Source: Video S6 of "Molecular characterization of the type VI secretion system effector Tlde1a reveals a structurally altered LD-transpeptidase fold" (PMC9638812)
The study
Tlde1a is a Salmonella Typhimurium toxin that acts on peptidoglycan, the cell wall layer in the periplasm. The authors study its structure and make single-residue variants, then test each variant for toxicity in E. coli and for activity on peptidoglycan.

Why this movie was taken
It is one of a set of ten time-lapses, one for the wild-type toxin and one for each variant. Here E. coli carry plasmid pBRA SP-Tlde1a R99A (arginine 99, a conserved residue, changed to alanine), with a pelB signal peptide that sends the protein to the periplasm. Cells sit on an LB-agarose pad with 0.2% L-arabinose, which induces expression, plus streptomycin, at 30 °C. Single panel, greyscale transmitted light (apparently phase contrast, 63× oil objective), cells dark on grey; no fluorescent marker. Images were taken every 15 min for 17 h; the clock reads hours:minutes. Scale bar 5 µm.

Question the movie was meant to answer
How do the growth, division, size and shape of E. coli behave over time while this variant is expressed in the periplasm?

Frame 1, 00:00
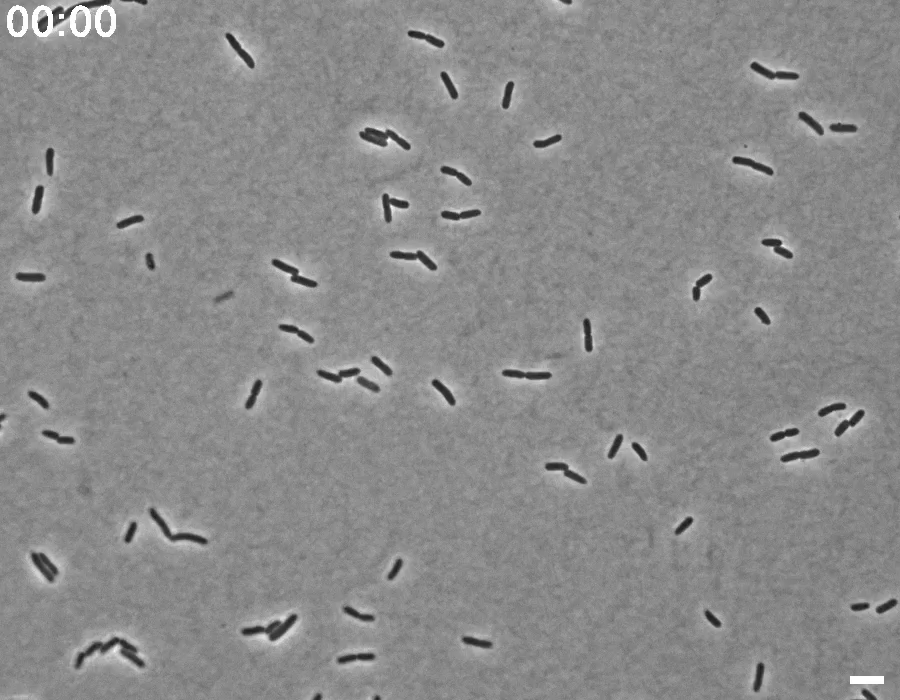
Each E. coli rod is held in shape by its peptidoglycan sacculus, a net of glycan strands crosslinked by short peptides in the periplasm that resists turgor. To grow, the cell inserts new strands along its sidewall while keeping its width nearly constant, then the divisome builds a septum at midcell. Tlde1a attacks this material. Earlier work describes it as an L,D-transpeptidase-like enzyme that trims the tetrapeptide stems used as crosslinking donors and swaps their terminal D-alanine for other D-amino acids. Exported wild-type toxin would be expected to weaken the wall, so cells swell, divide poorly and lyse. Here the pelB signal sends the R99A variant to the periplasm under arabinose induction, asking whether the toxin still works without arginine 99, which may help shape the active site or bind substrate.

At the start, the population looks healthy and undamaged. Most cells are straight, phase-dense rods roughly 3–5 µm long with even width, so wall synthesis is still shaping them normally. Many are constricted at midcell or lie as end-to-end pairs, evidence of recent or ongoing division. A couple of paler cells may already have lost cytoplasm, or may be out of focus. Any toxin made so far has left no general mark on cell shape.

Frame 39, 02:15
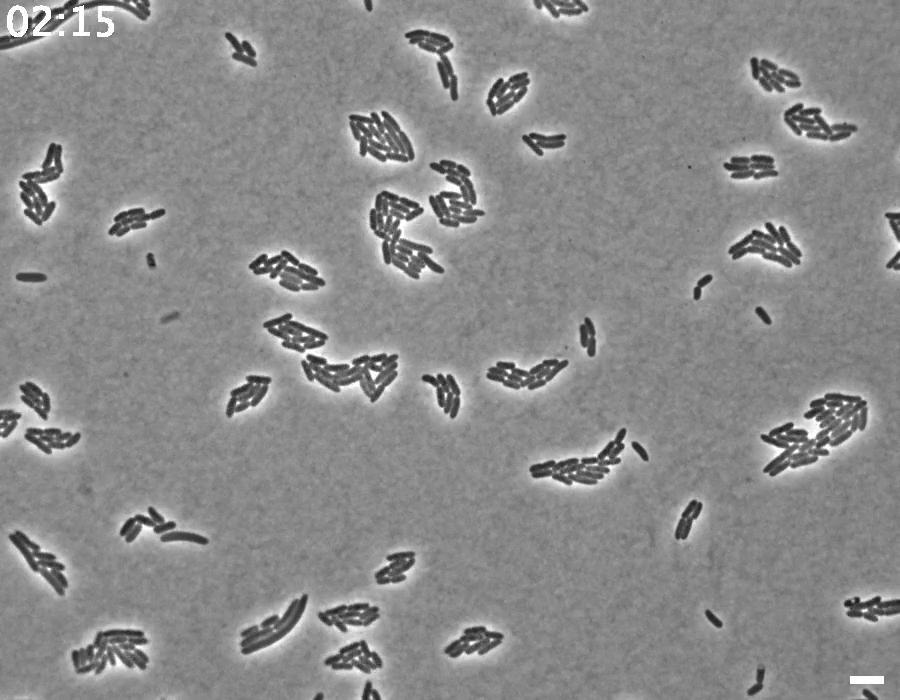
Most cells are growing and dividing at full pace, so their walls are still being extended along the side and sealed at septa despite induction. Lone cells and pairs have become microcolonies of roughly 4 to 12 rods, nearly two doublings of covered area in just over two hours, a plausible rate at 30 °C. After separating, daughters slide alongside each other and pack into rafts. Their width stays even, with no general swelling or lysis. R99A may have weakened the toxin, but too little may have accumulated yet to tell: in the companion wild-type movie, colonies grow just as fast over this interval.

The response is not uniform. A few cells elongate without finishing division, including a curved bundle in the lower-left colony and filaments in the upper-left corner that were already long at the start; residual toxin activity at the septum is possible, but so is an unrelated division block. A different curved cell, in a small lower-left group, stops lengthening at about 6.5 µm within the first hour. Several isolated rods do not grow, perhaps being dead, dormant or stopped by streptomycin after plasmid loss. One rod at the lower edge divides once, then one daughter pales at its outer pole from about 01:00 while keeping its outline, as if cytoplasm were retreating inside an intact sacculus. The isolated pale cell has only drifted, which supports its being dead.

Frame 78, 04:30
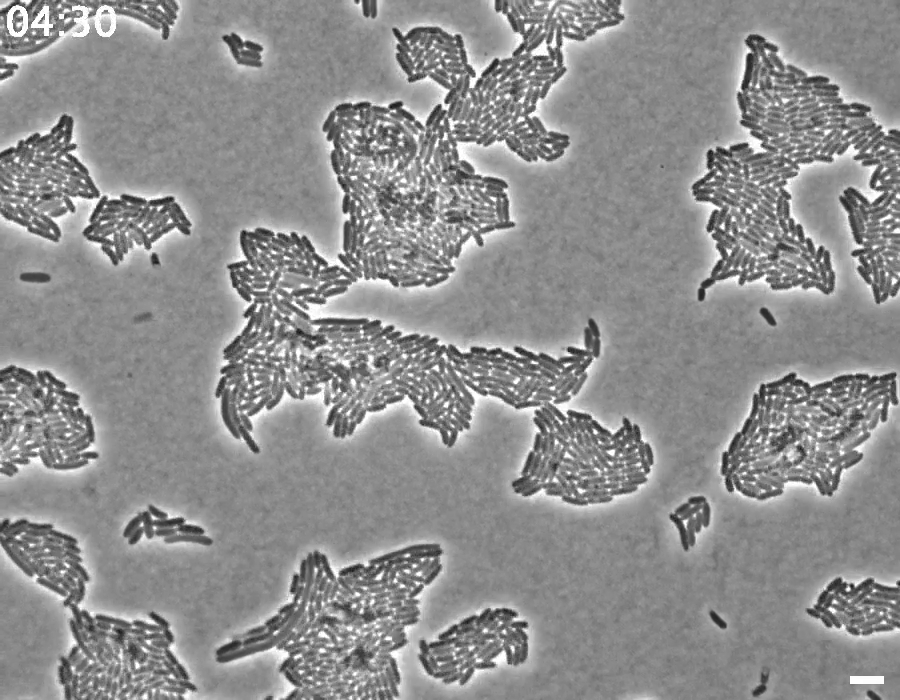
The R99A-expressing cells keep elongating and dividing, so more than four hours of induction has not overwhelmed wall synthesis or septation. Their cover of the pad grows almost threefold, about one and a half further doublings, and neighbours have merged into continuous sheets of evenly wide rods. Footprint growth eases from about 0.8 to 0.5 doublings per hour, but cells carrying C131A (which presumably removes the catalytic cysteine) slow in the same way in their own movie, so crowding is the likelier cause. With wild-type toxin, by contrast, colonies have stopped spreading by this time, as long, bent filaments among the first lysed cells. The absence of any such general change here strengthens the case that R99A is poorly toxic, although expression is not measured.

Growth within a packed sheet builds pressure that cells at the centre cannot relieve sideways. Dark, disordered patches appear inside the largest colonies from about 03:30 and spread, probably as cells tilt or slip into a second layer. Interior cells look paler mainly because packing alters phase contrast.

A few small groups gain only a few cells, and several isolated rods still do not grow. The curved bundle at lower left now lies beside shorter rods in a merged colony, so any division block there does not spread. The curved cell of the small group has not lengthened and begins to pale from one end, and the rod at the lower edge keeps emptying from its pole.

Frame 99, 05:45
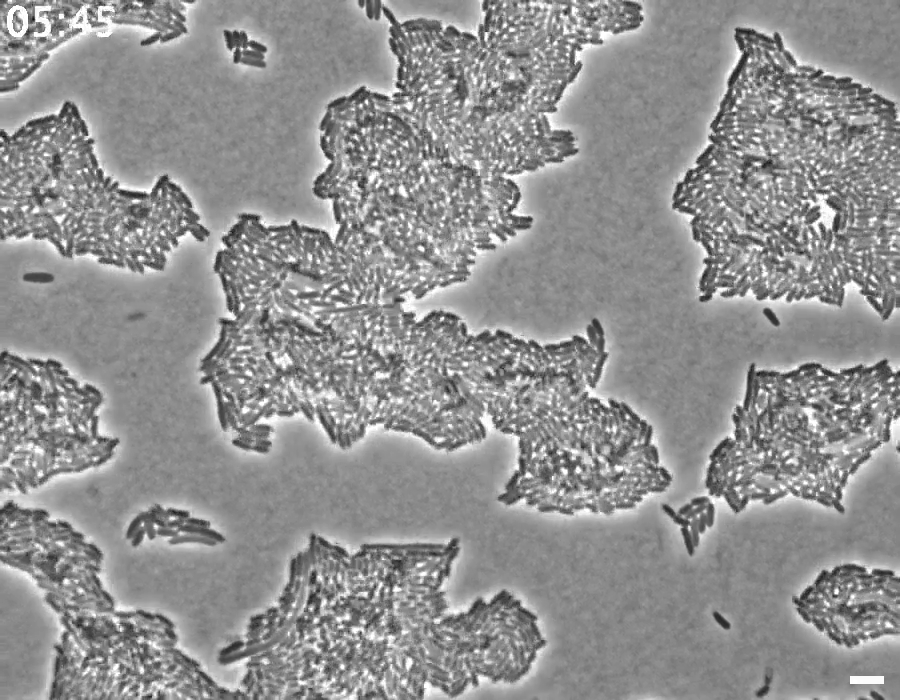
The R99A-expressing cells keep adding wall and dividing, but their growth now goes increasingly into stacking as well as spreading. Colony footprints gain about a third in 75 minutes, less than before; hidden upper layers probably account for some of that, so it need not mean slower division, and C131A colonies expand by the same fraction over this interval in their movie. Orderly rafts turn into a grainy mosaic, first at the crowded centres and then nearly to the rims, probably as compressed cells buckle, tilt and overlap. Cells at the margins, free to push outward, remain evenly wide, smooth-sided rods. Advancing fronts fuse the upper and lower central colonies and nearly close the bare agar enclosed by the right-hand one.

No general swelling or widespread lysis accompanies this, again suggesting weak toxicity, though overlap could hide scattered deaths inside. Two single cells do appear to be dying. The curved cell in the small lower-left group, still no longer than before, keeps losing phase density although it borders open agar, so packing does not explain it. The rod at the lower edge is now an empty outline except near its septum. Both keep their shape, unlike cells whose weakened wall gives way. The rest of the small group grows slowly, and the isolated lower-right rod remains inert.

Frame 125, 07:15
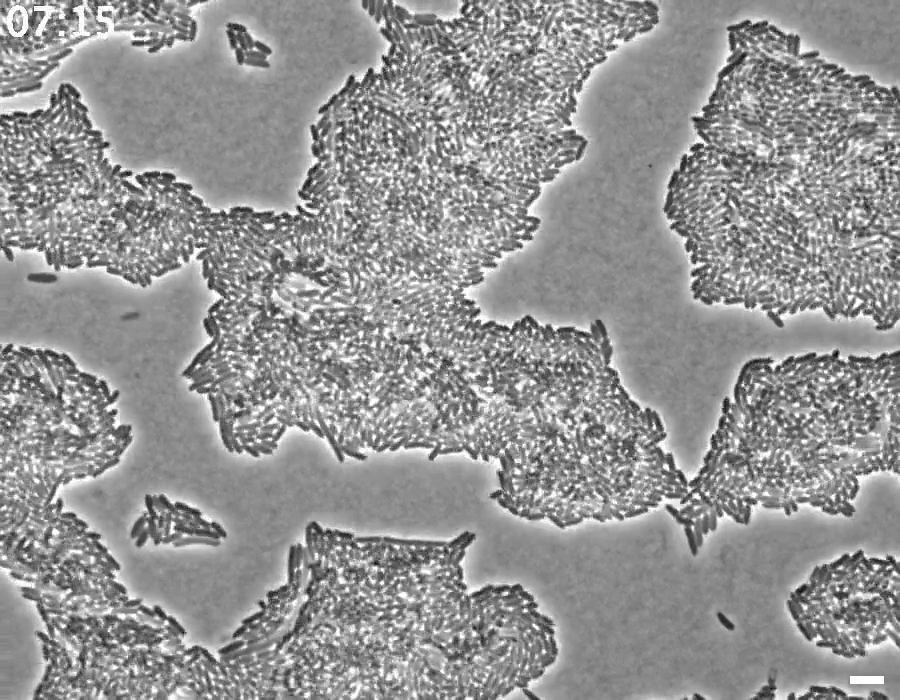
The R99A-expressing population keeps producing rods, but its sideways spread has slowed markedly: footprints grow by about a fifth in 90 minutes, where they once doubled in little over an hour. Stacking probably still absorbs some new cells, since the fine, disordered mosaic now reaches most margins. Local nutrient or oxygen depletion could also be slowing division, and the two cannot be separated here; C131A cells slow as much, so toxicity is not needed to explain it. The left colony joins the central mass, the lower-right colonies meet at a narrow bridge, and the right-hand colony seals its enclosed gap.

Edge cells remain evenly wide, without general swelling, whereas wild-type-toxin cells are swollen or lysed by this time in their movie, so weak toxicity still fits. Inside the central mass, a smooth pale pocket widens by about 06:30 among long cells that were already pale, and persists. A few cells may have lysed there, or the sheet may have pulled apart. A second pale strip appears from about 06:15 along the curved bundle in the bottom colony, where the upper layer ends; it may be a gap, an edge effect or paling cells. The curved cell of the small group is now only a pale outline, probably a dead cell.

A straight filament or chain about 13 µm long edges the bottom colony until a break by 07:15 leaves a piece of about 10 µm beside a short one, so division or separation is delayed rather than abolished. The small upper group stays nearly static.

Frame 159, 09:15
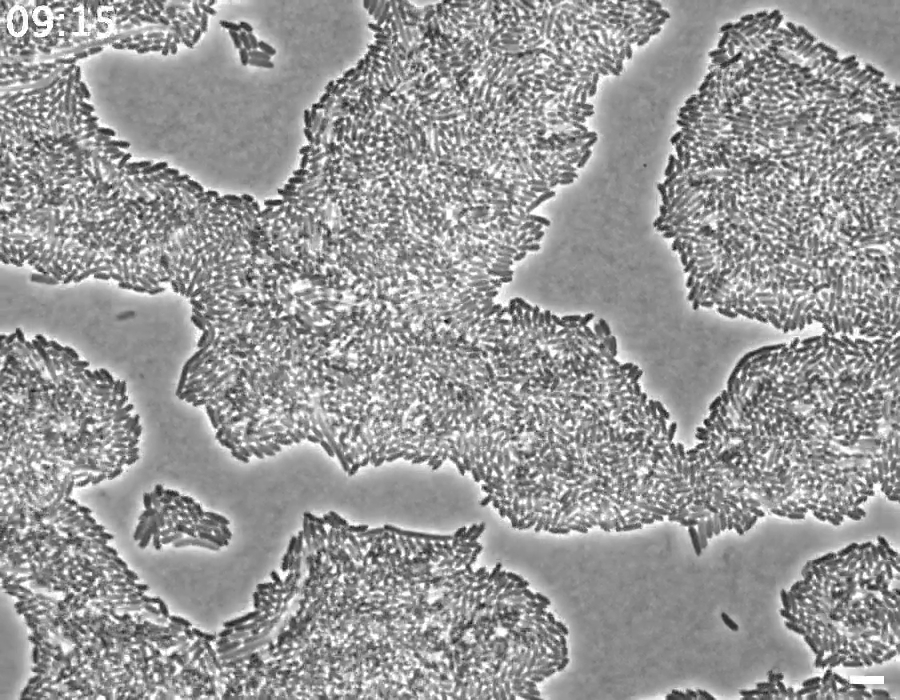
The R99A-expressing cells are still adding biomass, but outward growth has slowed sharply: most free fronts advance only about 1 µm in two hours, well under a cell length, and total cover rises by about 15%. Slowing without general damage suggests crowding and depletion of nutrients or oxygen, with some growth probably hidden in upper layers. Many edge rods look shorter but have not widened; in other E. coli cultures, cells shorten as growth slows and division continues, though tilting could contribute here.

The pale pocket in the central mass shrinks and largely fills with short rods by 09:15. Neighbours can therefore close it, whether it began as a tear or a few lysed cells, and no spreading death follows. The pale strip along the curved bundle in the bottom colony remains. The piece of about 10 µm left from the broken filament or chain now bows with the advancing edge and does not divide further, while short rods occupy the rest of that margin. The left colony's lower front overtakes one inert rod, the bridge thickens, and the small lower-left group adds a few cells around its pale, unchanging curved cell.

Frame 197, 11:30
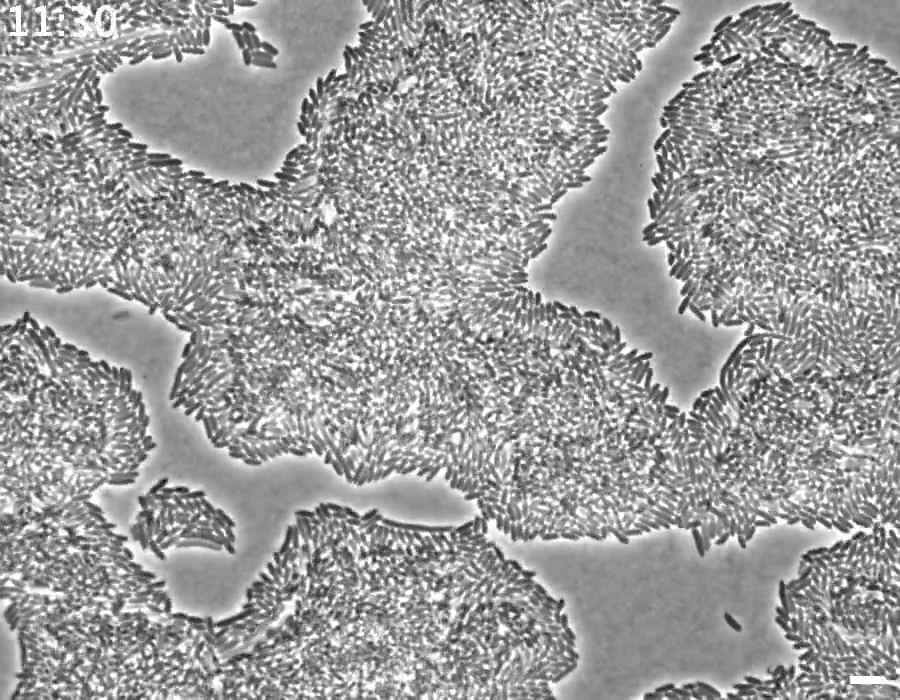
The R99A-expressing cells still make new wall, but only slowly: free fronts typically advance about 1 µm, and rarely more than 2 µm, in over two hours, with no sudden halt. That gradual slowdown without swelling or mass lysis fits nutrient or oxygen limitation plus crowding better than a collapsing wall; in the wild-type movie, survivors at this time are hugely ballooned among ghosts. Growth inside the sheet still pushes it outward, closing much of the slit between the right-hand and lower-right colonies, bringing the bottom colony into contact with the central mass and joining the small right-hand colony to its neighbour. Many rods now fan out across the margins, probably squeezed outward, and they do not widen.

Abnormalities stay rare. A faint pale streak in the upper central mass opens into a small gap by about 10:15 and persists, perhaps a few lysed cells or a tear. The small lower-left group enlarges slightly, but its curved cell stays a pale outline of constant length, probably dead. The undivided piece of about 10 µm still edges the bottom colony, so delayed division or separation is not resolved there. The isolated lower-right rod remains inert.

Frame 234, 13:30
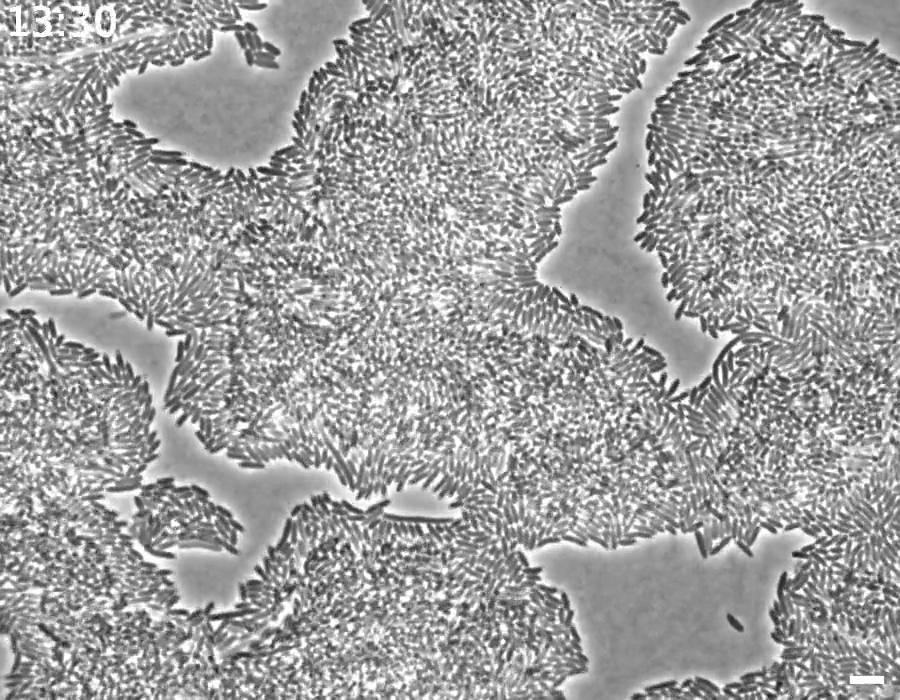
The R99A-expressing cells are still growing after 13.5 hours of induction, but very slowly: free fronts typically advance about 0.6 µm in two hours, with no abrupt stop. Growth pressure within the sheet now mainly closes remaining spaces. The bottom colony's point contact with the central mass broadens into a packed seam, the lower-right colony fuses more fully with its neighbour, and the channels beside the left and right-hand colonies narrow.

The small pale gap in the upper central mass also closes, so whether it began as a tear or as a few lysed cells, it did not seed spreading death. The pale strip along the curved bundle in the bottom colony does not close. Edge rods do not widen, and no general swelling or lysis appears. Intact rods under late, probably nutrient-limited growth again fit weak toxicity, although expression remains unmeasured.

The piece of about 10 µm on the bottom colony persists, so incomplete division or separation remains local. The curved cell in the small lower-left group is still a pale, non-growing outline while rods around it slowly multiply. The isolated rod at lower right stays inert.

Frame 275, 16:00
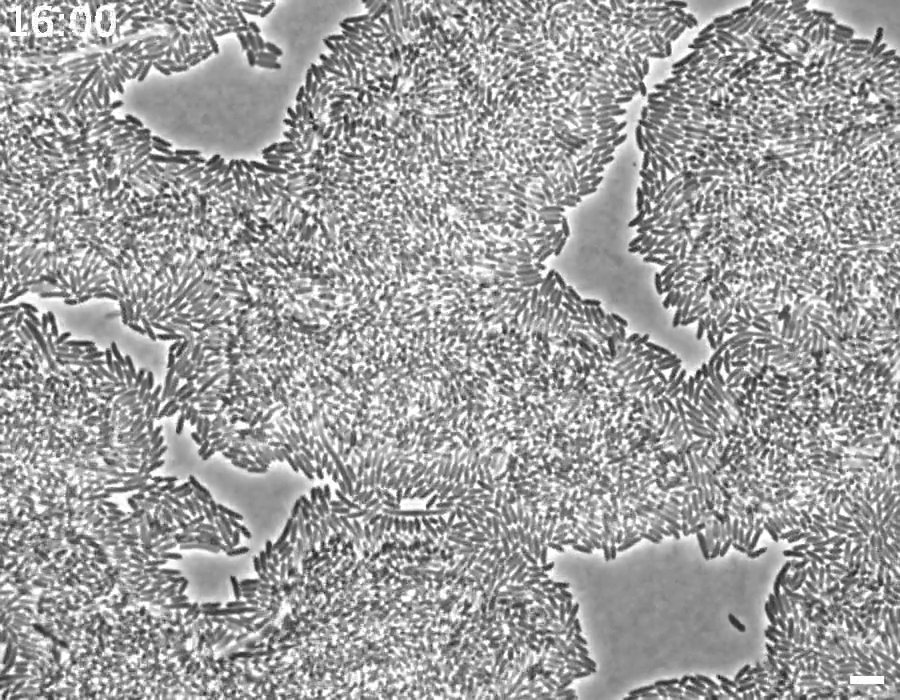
The R99A-expressing cells are still pushing outward after 16 hours of induction, though slowly: free fronts typically advance about 0.4 µm in two and a half hours, and rarely more than 1.3 µm. Opposing fronts converge gradually. The left colony meets the central mass by about 14:45, cutting their channel in two, and cells soon begin to bridge the upper right-hand channel. Rods from the central mass steadily fill the slit above the bottom colony, leaving only a small pocket. Where rods are pushed into open space many point outward, probably aligned by the flow of growth from behind.

The cells show no widening, visible lysis or new pale gaps. Their walls therefore still bear turgor during slow, probably nutrient-limited growth, consistent with weak R99A toxicity, although expression remains unmeasured.

The small lower-left group becomes more firmly joined to the left colony, while its curved cell stays a pale, unchanged outline, probably a dead cell rather than one still trying to divide. The bottom colony's filament or chain remains, now partly hidden by rods closing over it. The isolated lower-right rod remains inert.

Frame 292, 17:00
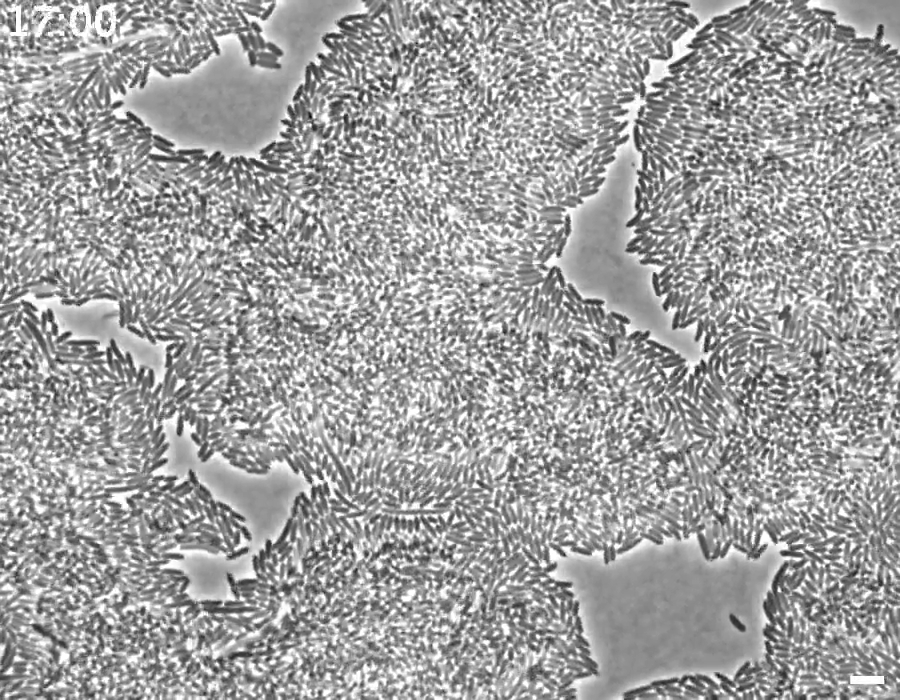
The R99A-expressing cells end the movie still growing very slowly, with generally intact walls after 17 hours of induction. In this last hour most fronts move by only a fraction of a cell length, and growth pressure shows mainly where spaces were already narrow. Rods from the central mass squeeze the pocket above the bottom colony down to a thin slit by about 16:45, the upper right-hand channel tightens, and the neck beside the small lower-left group narrows. Such slow creep fits nutrient limitation and crowding.

Edge rods are no wider than at the start, with no visible swelling, general lysis or new pale gaps. In the companion movies, wild-type toxin stops colony growth by about 04:15 and leaves ballooned cells and ghosts, while C131A colonies fill the field much as R99A does. Losing arginine 99 therefore leaves Tlde1a too weak to overwhelm wall synthesis under these conditions. Poor expression, stability or export could look the same, so the cause still needs protein measurements.

Rare exceptions remain: the pale curved cell at lower left, the filament or chain at the closing slit, now pale among crowding rods, and the isolated lower-right rod that never grows. Inert rods and occasional filaments also occur with C131A, so they need not reflect residual toxin activity.

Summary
E. coli rods resist turgor with a peptidoglycan sacculus, which they must extend along the sidewall and remodel at midcell to divide. Tlde1a attacks this layer from the periplasm. The companion wild-type movie shows what a potent toxin does: colonies slow from about 03:00, stop spreading by about 04:15, turn into long, bent filaments, then balloon and lyse.

Most cells expressing R99A did none of these. Healthy rods at 00:00 became microcolonies after nearly two doublings by 02:15, then merged sheets after about one and a half more by 04:30. Interior cells began to tilt or stack from about 03:30, and by 05:45 the sheets were largely a disordered mosaic. Outward growth eased from about 04:00 and was slow by 07:15, probably through crowding and depletion of nutrients or oxygen, with some growth hidden in upper layers; C131A colonies slowed in the same way. Typical front advance fell from about 1 µm per hour at 05:45 to under 0.2 µm per hour by the end, while colonies fused and gaps narrowed. Two small pale gaps inside the central mass closed without spreading death; a pale strip beside long cells in the bottom colony stayed. A few long cells, slow groups, inert rods and two or three probable single-cell deaths were exceptions.

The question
During R99A expression most cells grow and divide quickly for about four hours, then slow gradually. They remain rods that do not widen and are somewhat shorter late on, without general swelling, filamentation or lysis. Frames at 00:00, 02:15 and 04:30 show division and shape best; margins at 09:15, 13:30 and 17:00 show that normal shape persists.

The movie answers the question clearly for early growth and for edge cells, but only partly for late division and death inside the sheets, where overlap hides individuals. Set beside the wild-type movie and the C131A movie, in which cells fill the field, it shows that R99A is poorly toxic here. It cannot show why: lost catalysis, instability, poor export or low expression would look alike without protein measurements.

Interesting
First, growth varies between lineages. The small upper group reaches only a handful of cells by 04:30 and then almost stalls, while some single rods never divide. C131A cells show the same variety, so toxin activity is an unlikely cause; plasmid loss under streptomycin or dormancy could explain it. A plasmid-borne fluorescent reporter, an empty-vector control and viability dye would help.

Second, a few cells stay long: the curved bundle in the bottom colony, the upper-left filaments (already long at 00:00) and a chain or filament of about 13 µm that breaks by 07:15, leaving about 10 µm undivided. Residual activity at septa is possible, but C131A also has occasional long filaments, so confidence is low. Membrane and FtsZ labels would separate blocked division from unseparated chains.

Third, a few single cells fade without changing shape. A curved cell at lower left stops lengthening within the first hour and becomes a pale outline by 07:15; a rod at the lower edge empties from one pole from about 01:00. Their outlines persist, unlike the ballooning with wild-type toxin, which suggests membrane failure or shrinkage inside an intact wall. A dye that enters only leaky cells, compared with vector cells, would test this.

Fourth, edge rods lie mostly along the margins in places at 04:30 but often point outward by 13:30–17:00. C131A rods fan out too, so growth from behind probably aligns them, with moderate confidence. Confocal tracking on pads of different stiffness could test this.

